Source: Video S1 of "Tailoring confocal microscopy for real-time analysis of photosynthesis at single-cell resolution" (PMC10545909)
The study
The authors add red LEDs to a confocal microscope to measure chlorophyll fluorescence, and from it photosynthesis and photoprotection, in single cells and plastids of mosses, symbiotic algae and leaves.

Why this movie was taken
To test the setup on a simple tissue, protonema of the moss Physcomitrium patens (presumably wild type), which contains caulonema and chloroplast-rich chloronema cells. Samples are dark-adapted, given red actinic light (500 µmol photons m⁻² s⁻¹) for 6 min, then returned to darkness. The signal is chlorophyll fluorescence (488 nm excitation, 650–700 nm collection), with no added marker. Artificial colour, dark blue to white, shows summed raw fluorescence (300 to 1651 on the final frame's scale). Four time courses are included; the final frame shows one field. Each image is a projection of 15–20 slices, about 1 min apart, with a clock reading 14:04 at the end. Scale bar 50 µm. The opening frame is a graphic overview, not data.

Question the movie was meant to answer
How does chlorophyll fluorescence in individual cells and plastids behave over time under this light regime?

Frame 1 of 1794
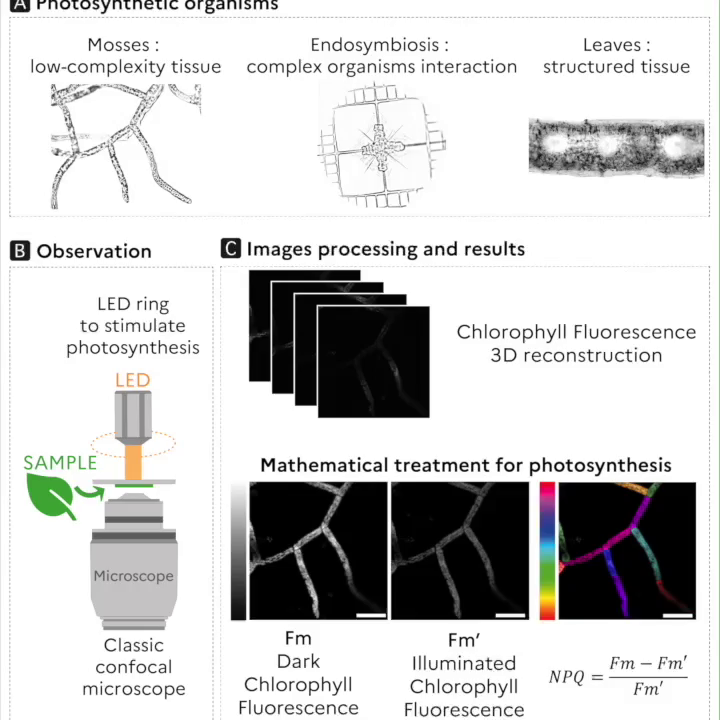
Moss protonema is a filament one cell wide, so each cell, with its own set of chloroplasts, can be followed separately. Inside those chloroplasts, chlorophyll in the antennae passes absorbed energy to photosystem II, where it drives electron transport, is lost as heat, or is re-emitted as fluorescence. In the dark the heat-loss route is mostly relaxed. Strong light acidifies the thylakoid lumen, and in P. patens, other work shows, this engages PSBS and LHCSR proteins, with zeaxanthin enhancing the effect. Fluorescence then falls by non-photochemical quenching (NPQ), provided the laser excitation keeps photosystem II centres closed, as the Fm and Fm′ labels imply.

The experiment asks how quickly each cell quenches under red light, how far it recovers in darkness, and whether neighbours agree.

No living time course has begun: this frame is a summary graphic. Its example filament is bright when dark-adapted and dimmer throughout when illuminated, consistent with quenching, and its NPQ map gives adjoining cells different values, suggesting that each cell regulates somewhat independently. One branch fades toward its tip, probably because the apical cell has fewer or less pigmented chloroplasts or lies out of focus. Because NPQ is a ratio within each cell, such static brightness differences should largely cancel.

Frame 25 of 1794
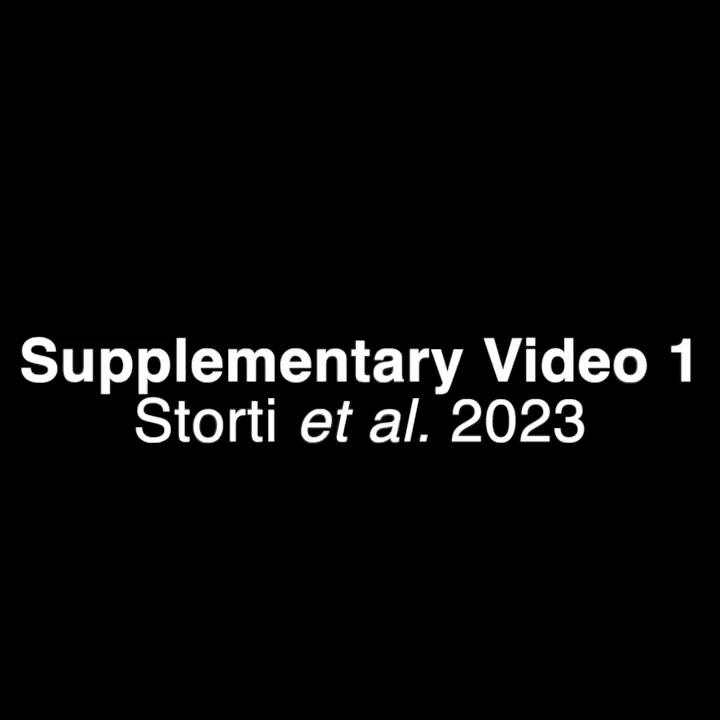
No moss cell has been measured yet: the summary graphic stayed unchanged and then gave way to a title card, so the dark field holds no chloroplasts and says nothing about quenching. The time course still has to supply each cell's dark-adapted fluorescence, the reference against which any later fall counts as NPQ.

What follows the light change can help separate the causes of dimming. In plants and mosses generally, quenching that depends on lumen acidity relaxes within minutes of darkness as the proton gradient collapses, whereas zeaxanthin-dependent quenching and photoinhibition reverse more slowly. Chloroplasts moving or drifting out of the imaged slices would instead redistribute the signal or change their outlines. With about a minute between images, the fastest onset of quenching will probably be only coarsely resolved.

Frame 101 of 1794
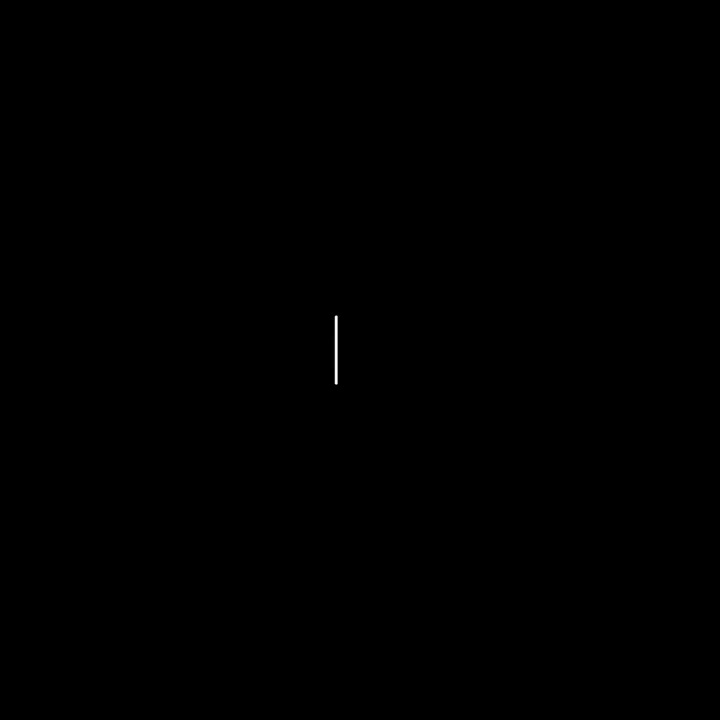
The moss cells are still unseen: the lone straight stroke on an empty field is part of the title animation. It is not a filament or chloroplast signal, so this interval says nothing about photosynthesis or quenching.

When the filaments appear, any images taken before the red light comes on will be a useful control. The 488 nm laser is itself absorbed by chlorophyll b and carotenoids in the antennae, so repeated scanning could drive some electron transport and lumen acidification, or bleach pigment. If chloroplasts hold steady fluorescence through repeated dark scans and dim only under the red light, the actinic light is the likely trigger. A decline already under way in darkness would point to the scanning instead.

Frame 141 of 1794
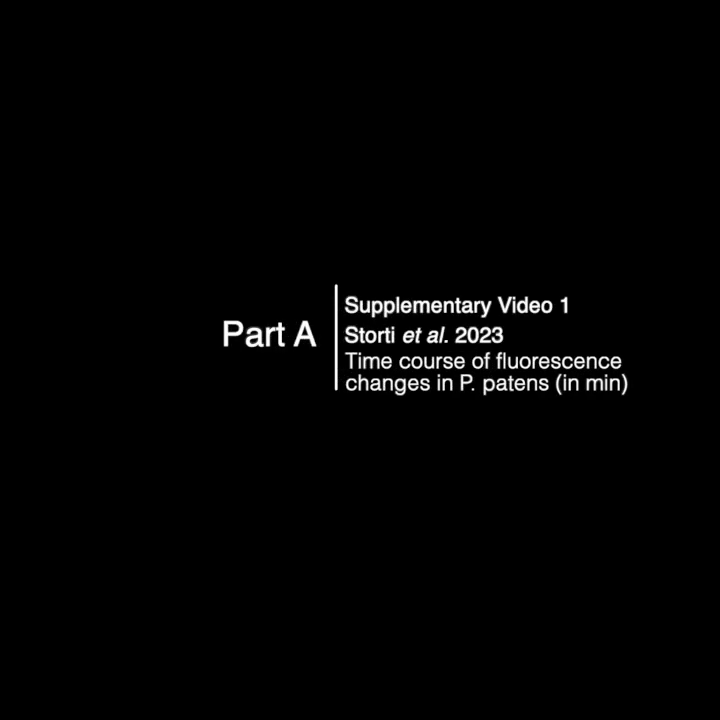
No moss cell has been imaged yet, so quenching remains untested. The title card now reads "Part A", a time course of fluorescence changes in *P. patens* in minutes, and names no genotype.

The title promises fluorescence rather than NPQ, which affects how the cells should be compared. Chloronema cells are packed with chloroplasts, while caulonema cells have fewer, so at the same NPQ a chloronema cell would start brighter and lose more counts. A larger absolute drop would therefore not by itself mean stronger photoprotection; what matters is each cell's fractional fall from its own dark-adapted level. If neighbouring cells or plastids fall by different fractions, their lumen acidification or their PSBS, LHCSR or zeaxanthin content probably differs, provided they stay within the imaged slices.

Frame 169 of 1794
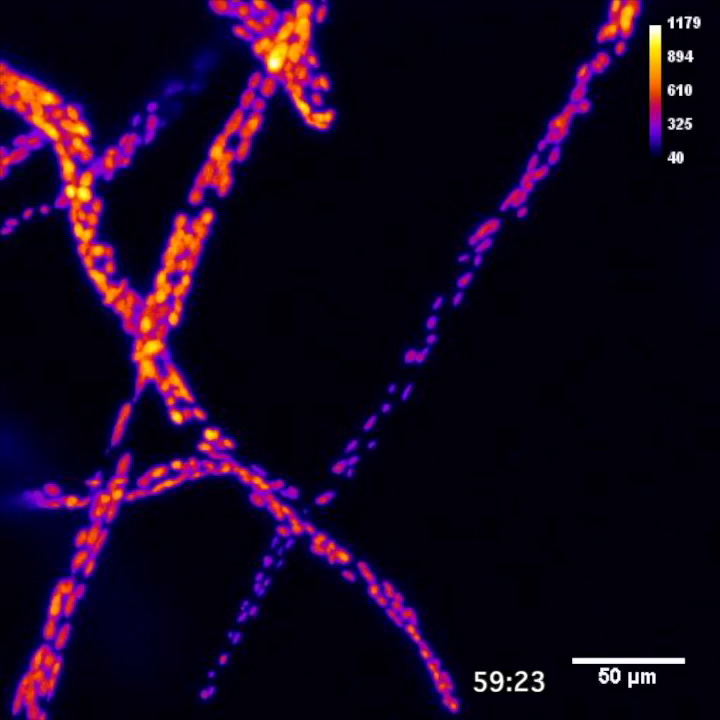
The moss cells now appear, probably still dark-adapted with heat-loss quenching largely relaxed. The clock reads 59:23, and its last digits count 24ths of a minute, so this is a wrapped count just before zero, at the very start of the sequence. This single image can set each plastid's reference, and no response can be read yet.

Chlorophyll fluorescence resolves separate chloroplasts, many lying along the cell margins, probably pressed there by the central vacuole. Plastid-free gaps likely mark the ends of adjoining cells. Densely packed filaments are probably chloronema. The long filament with scattered, slender plastids is probably caulonema, though shape alone cannot settle it.

Those sparse plastids are also individually dimmer, so fewer chloroplasts alone does not explain the weaker cells; each probably holds less chlorophyll or is thinner, or sits partly outside the slices. The brightest spots include filament crossings, where the summed projection stacks plastids, so they need not mean weaker quenching, and mixed signals there should not be assigned to one cell.

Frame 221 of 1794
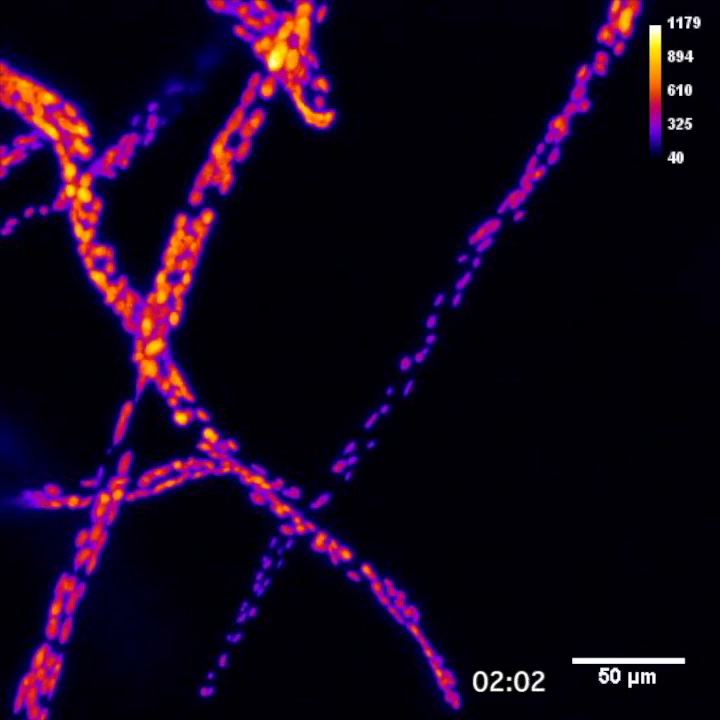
The chloroplasts keep nearly the same fluorescence from 59:23 to 02:02, so no field-wide quenching has developed, either in the densely packed cells or in those with sparse plastids; densely packed cells differ by only a few per cent over three scans. At 500 µmol photons m⁻² s⁻¹, lumen acidification and PSBS/LHCSR-dependent quenching would normally dim moss plastids within a minute or two, so these cells are most likely still in darkness. If so, this is the dark control: repeated 488 nm scanning alone has not built up enough quenching or bleaching to show.

Individual plastids do shift by a few micrometres. In the sparse, probably caulonemal, filament, two that nearly touched have separated, while the filament itself stays in place. This is probably transport on the cytoskeleton, perhaps encouraged by the blue laser, though a slight change in depth is possible. Small local brightness changes have no common direction and may reflect such repositioning.

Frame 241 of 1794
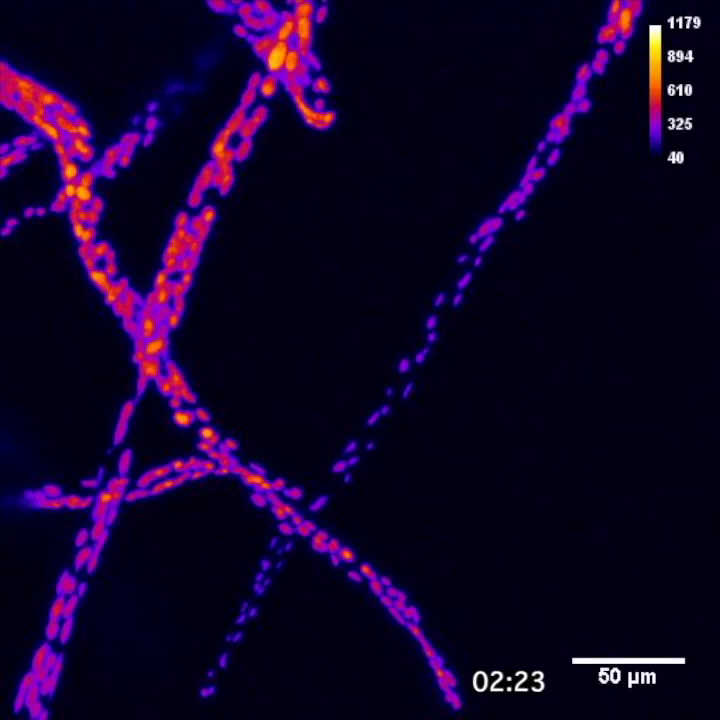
Energy-dependent quenching has probably begun across the protonema: between 02:17 and 02:20 the chloroplasts dim together, the well-packed cells losing roughly a fifth to a third of their fluorescence. Red light presumably now drives electron transport, acidifying the thylakoid lumen and activating PSBS and LHCSR proteins, so antennae lose more energy as heat. Plastids largely keep their positions and outlines, and the earlier dark scans caused no such fall, which argues against movement or gradual bleaching. A faintly raised background may be stray actinic light, supporting light-on and slightly masking the drop.

The single step is a new image replacing the last one, each held for one minute on the clock, so quenching had up to about a minute to develop and its true onset rate is unresolved. Sparse, probably caulonemal, cells dim by a similar fraction, a little over a quarter, so their small absolute loss reflects their low starting signal. A bright plastid near one crossing dims much less than its neighbours, perhaps because of overlap or weaker quenching.

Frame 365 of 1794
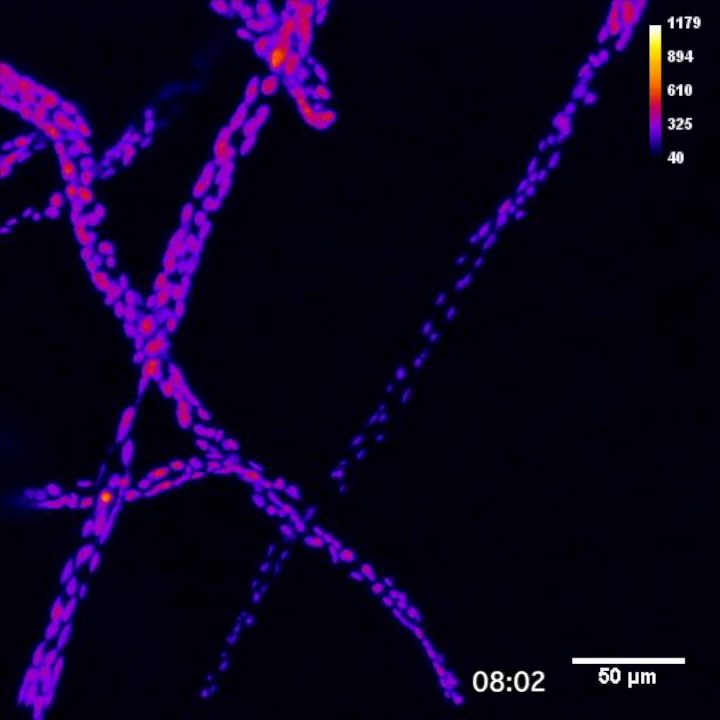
Across the protonema, quenching deepens quickly and then levels off. Most cells lose roughly another third of the chlorophyll fluorescence they still had, chiefly between 02:23 and 03:20, then dim more slowly until about 06:11 and change little by 08:02, when they hold about half their dark-adapted level. The sparse, probably caulonemal, cells reach about the same fraction. The steep phase fits PSBS/LHCSR activation by an acid lumen; in the paper's companion movie of an NPQ mutant, field fluorescence falls only about a tenth in the same regime, so bleaching or drift cannot supply this loss. The slower tail probably reflects zeaxanthin build-up, perhaps with some photoinhibition or state transitions, which this signal cannot separate.

Some chloroplasts shift or spread apart, but filaments stay in place and almost all plastids dim. One plastid at the lower-left crossing stays nearly as bright while its neighbours fade. Static overlap would not prevent a proportional fall; it may quench weakly, have turned on end, or have another plastid moved over it.

There is no recovery by 08:02, so the red light is probably still on.

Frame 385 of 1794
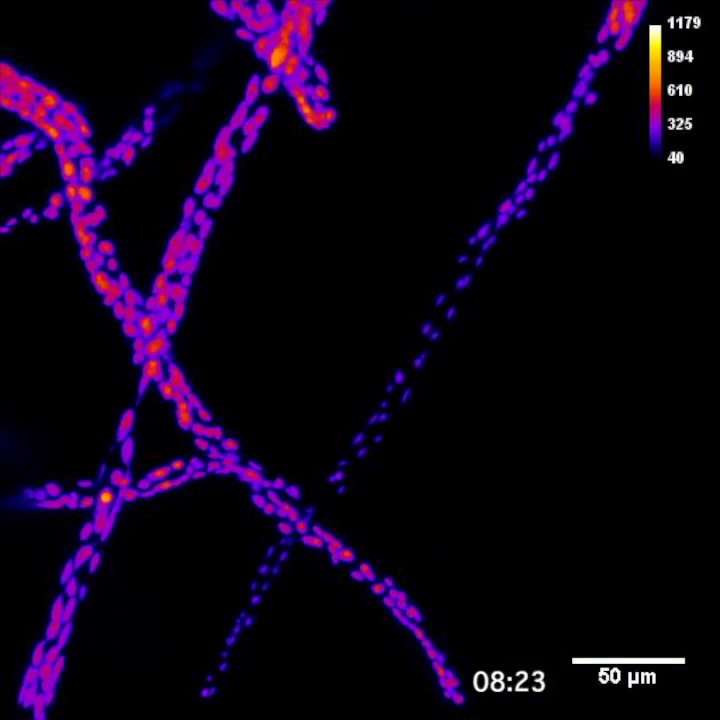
Energy-dependent quenching is starting to relax: between 08:17 and 08:20 many moss chloroplasts brighten together, just as the background drops. That puts light-off here, about six minutes after quenching began at 02:20. Once electron transport stops, the lumen presumably becomes less acidic and PSBS and LHCSR lose their activation, so antennae shed less energy as heat. Losing stray red light could only lower the signal, and plastids mostly hold their places, so neither explains the rise.

Recovery is uneven. Plastids in the thick left-hand filament gain about a third, while those in the straight filament crossing it gain about half as much, probably because lumen acidity or its relaxation differs between cells. Sparse cells change little in absolute terms, and in the middle of the right-hand filament the change is within the uncertainty of their low signal. All cells remain below their dark-adapted level. With images about a minute apart, this step does not give the true relaxation rate.

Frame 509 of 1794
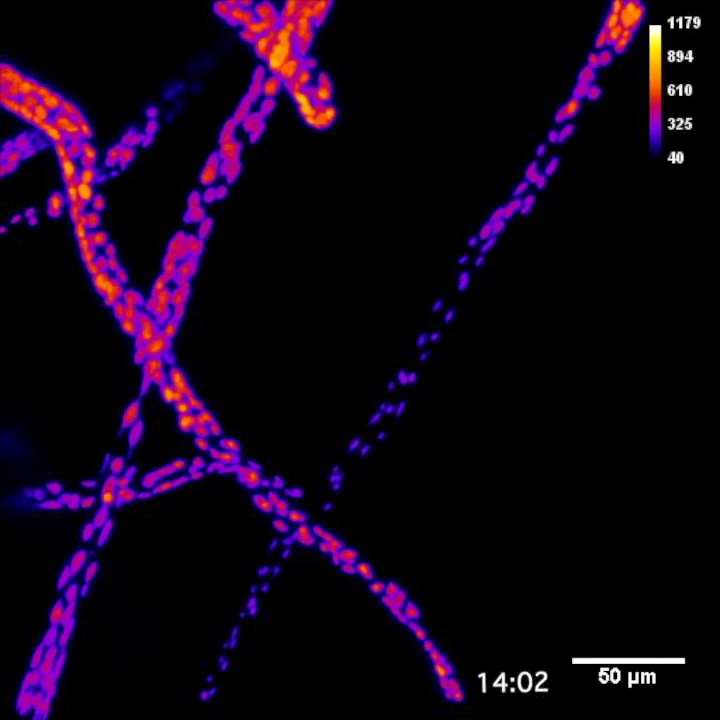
Quenching relaxes within two to three minutes in the well-packed cells, but not fully. The thick left-hand filament returns from half to about 86% of its dark-adapted chlorophyll fluorescence by 09:20 and then holds. The straight filament, slow at first, climbs over three images to about 82%. That timing fits collapse of the proton gradient, which switches off PSBS and LHCSR. The shortfall of roughly 10–20% could be zeaxanthin-dependent quenching or photoinhibition, or partly bleaching and drift over repeated scans.

Sparse, probably caulonemal, plastids behave differently along the same filament. Those near the top recover to nearly 90%, whereas lower ones stay at about 55% for several images and creep to only about two thirds by 13:05, either through slower relaxation or because they left the slices.

By 14:02 the straight filament has dimmed sharply in darkness, while the thick filament nearly holds and the right-hand filament brightens a little. Renewed quenching would not readily explain opposite changes, so a small depth shift is more likely. The bright plastid at the lower-left crossing brightened past its starting level after light-off, then faded at 14:02. It therefore does quench, and overlap or position probably explains its persistence.

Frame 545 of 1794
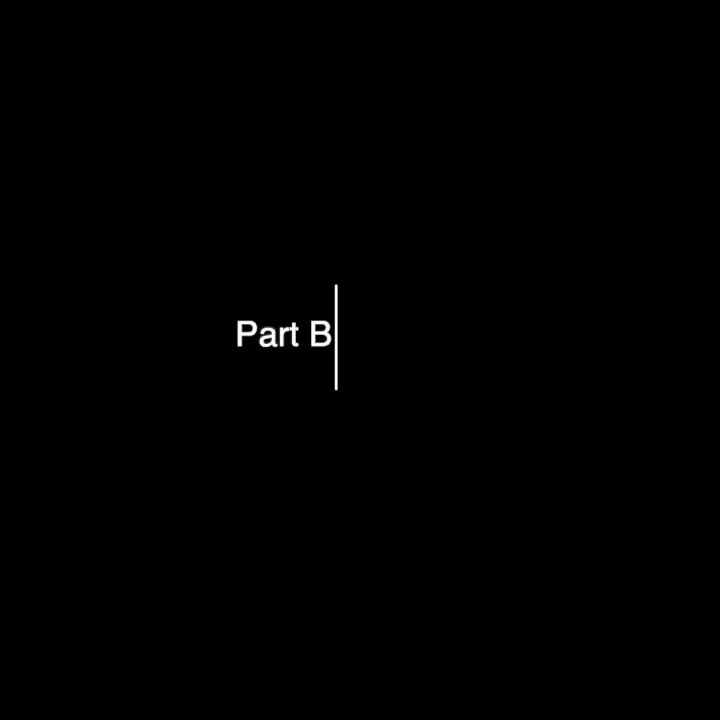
The first moss time course ends with its chloroplasts in the partly relaxed state already described. From 14:02 to 14:14 no plastid changes brightness or position, almost certainly because one acquisition is being held, so this is not evidence that fluorescence is stable. The straight filament's late dimming therefore rests on a single image, and my depth-shift explanation remains untested.

The "Part B" card brings no new cells yet. Part A shows that well-packed cells quickly reversed roughly two thirds or more of their quenching and kept a remainder for six minutes of darkness. In plants and mosses, zeaxanthin-dependent quenching relaxes over about 10–60 minutes (PMC13150299), so some of this remainder may be zeaxanthin made in the light, with photoinhibition, bleaching and drift as alternatives. If another field dims and recovers with similar timing, that would support a general light response of protonemal chloroplasts, while differences among its cells would test whether the uneven recovery is biological.

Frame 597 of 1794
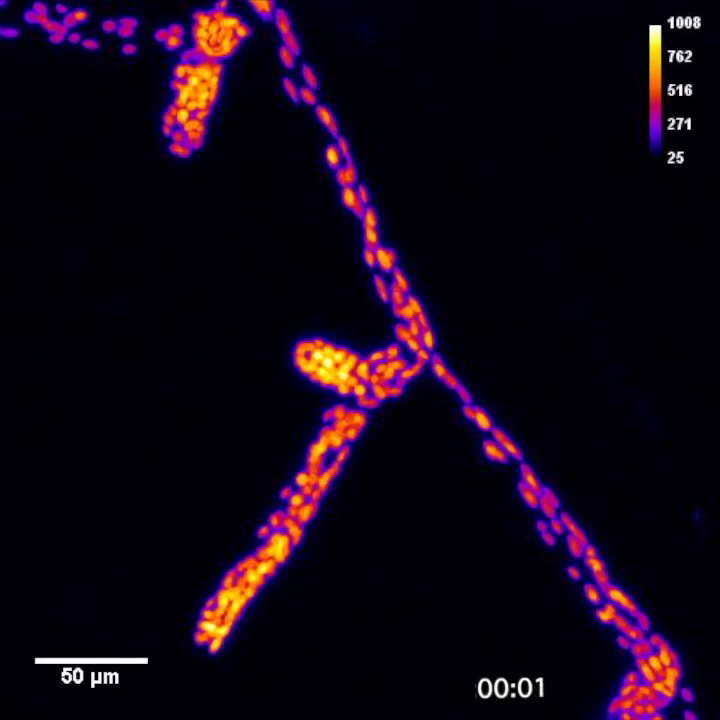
A second stretch of protonema is now in view, probably still dark-adapted. At 00:01 the background is dark, and in Part A the fluorescence fell only from about 02:20, so these plastids are probably giving their reference signal. One image cannot show whether they are quenching.

This field puts contrasting cells side by side. The long filament carries spindle-shaped chloroplasts lined up along its axis, which suggests caulonema. From it a side branch appears to arise, its cells crowded with rounder plastids, as in chloronema; in P. patens, caulonemal cells commonly form such branches. A short, round-ended cell on this branch is probably a young outgrowth, and its tight packing stacks plastids in the projection, helping explain why it is brightest.

Many slender plastids are nearly as bright as those at the branch base, so the weak plastid signal in Part A's sparse filament is not general to this cell type. Fractional quenching in the two cell types should be easier to compare here.

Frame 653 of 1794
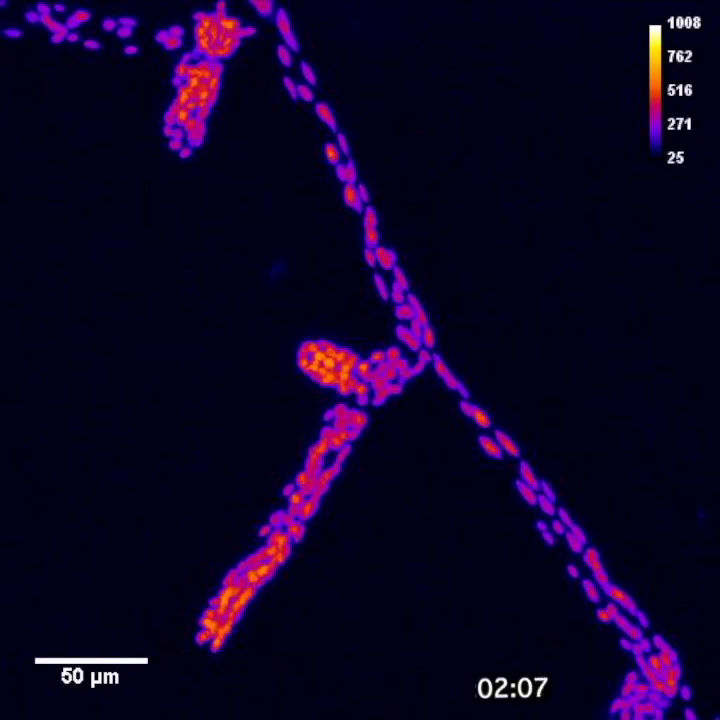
Energy-dependent quenching now starts in both parts of this filament network, in the axial, probably caulonemal, cells as well as the crowded chloronema-like branch. After nearly steady fluorescence from 00:01 to 01:22, all chloroplasts are dimmer by 02:07, by about a third to two fifths. The background rises slightly, presumably stray red light, so the true loss may be a little larger. That stability and the kept outlines again argue against scan bleaching or plastid movement.

The two cell types lose broadly similar fractions, so their lumens probably acidify and activate PSBS/LHCSR comparably at this stage. The round-ended outgrowth loses the same fraction as the branch-base cell beside it and stays brightest only because it began so, while the axial cells just above the junction lose slightly more than the rest. The dimming arrives as one image step, so its onset rate is unresolved.

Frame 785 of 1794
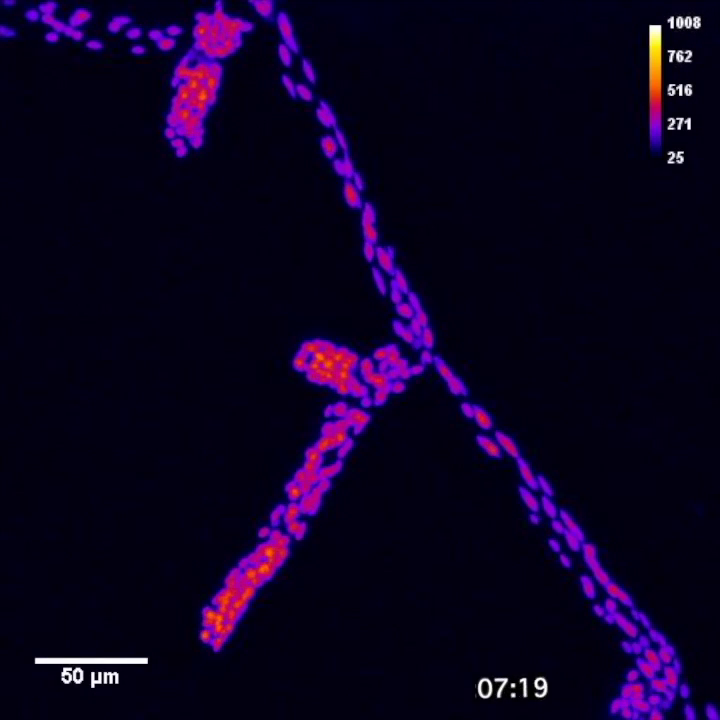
Quenching deepens a little more in nearly every plastid and then almost holds, so lumen acidity and PSBS/LHCSR activation have probably reached a near-steady state under the red light. Most of the extra loss falls between 02:07 and 03:07, and only slow, small dimming follows to 07:19, when cells hold about half to three fifths of their dark-adapted chlorophyll fluorescence. This second phase is shallower than Part A's, perhaps because the first lit image here caught more of the fast phase. A slow zeaxanthin contribution would fit the tail, but is not separable.

The round-ended outgrowth follows the same course as the branch-base cell, so this young-looking, tightly packed cell shows neither weaker nor delayed quenching. The axial, probably caulonemal, plastids settle at similar fractions, slightly lower near the junction.

Meanwhile plastids reposition: those in the branch-base cell spread apart, and several along the axial filament slide. In P. patens, chloroplasts can move on both microtubules and actin filaments (PMC4853393), and red and blue light can both drive it, but no shared direction is evident here, and such shuffling would not dim almost every plastid together.

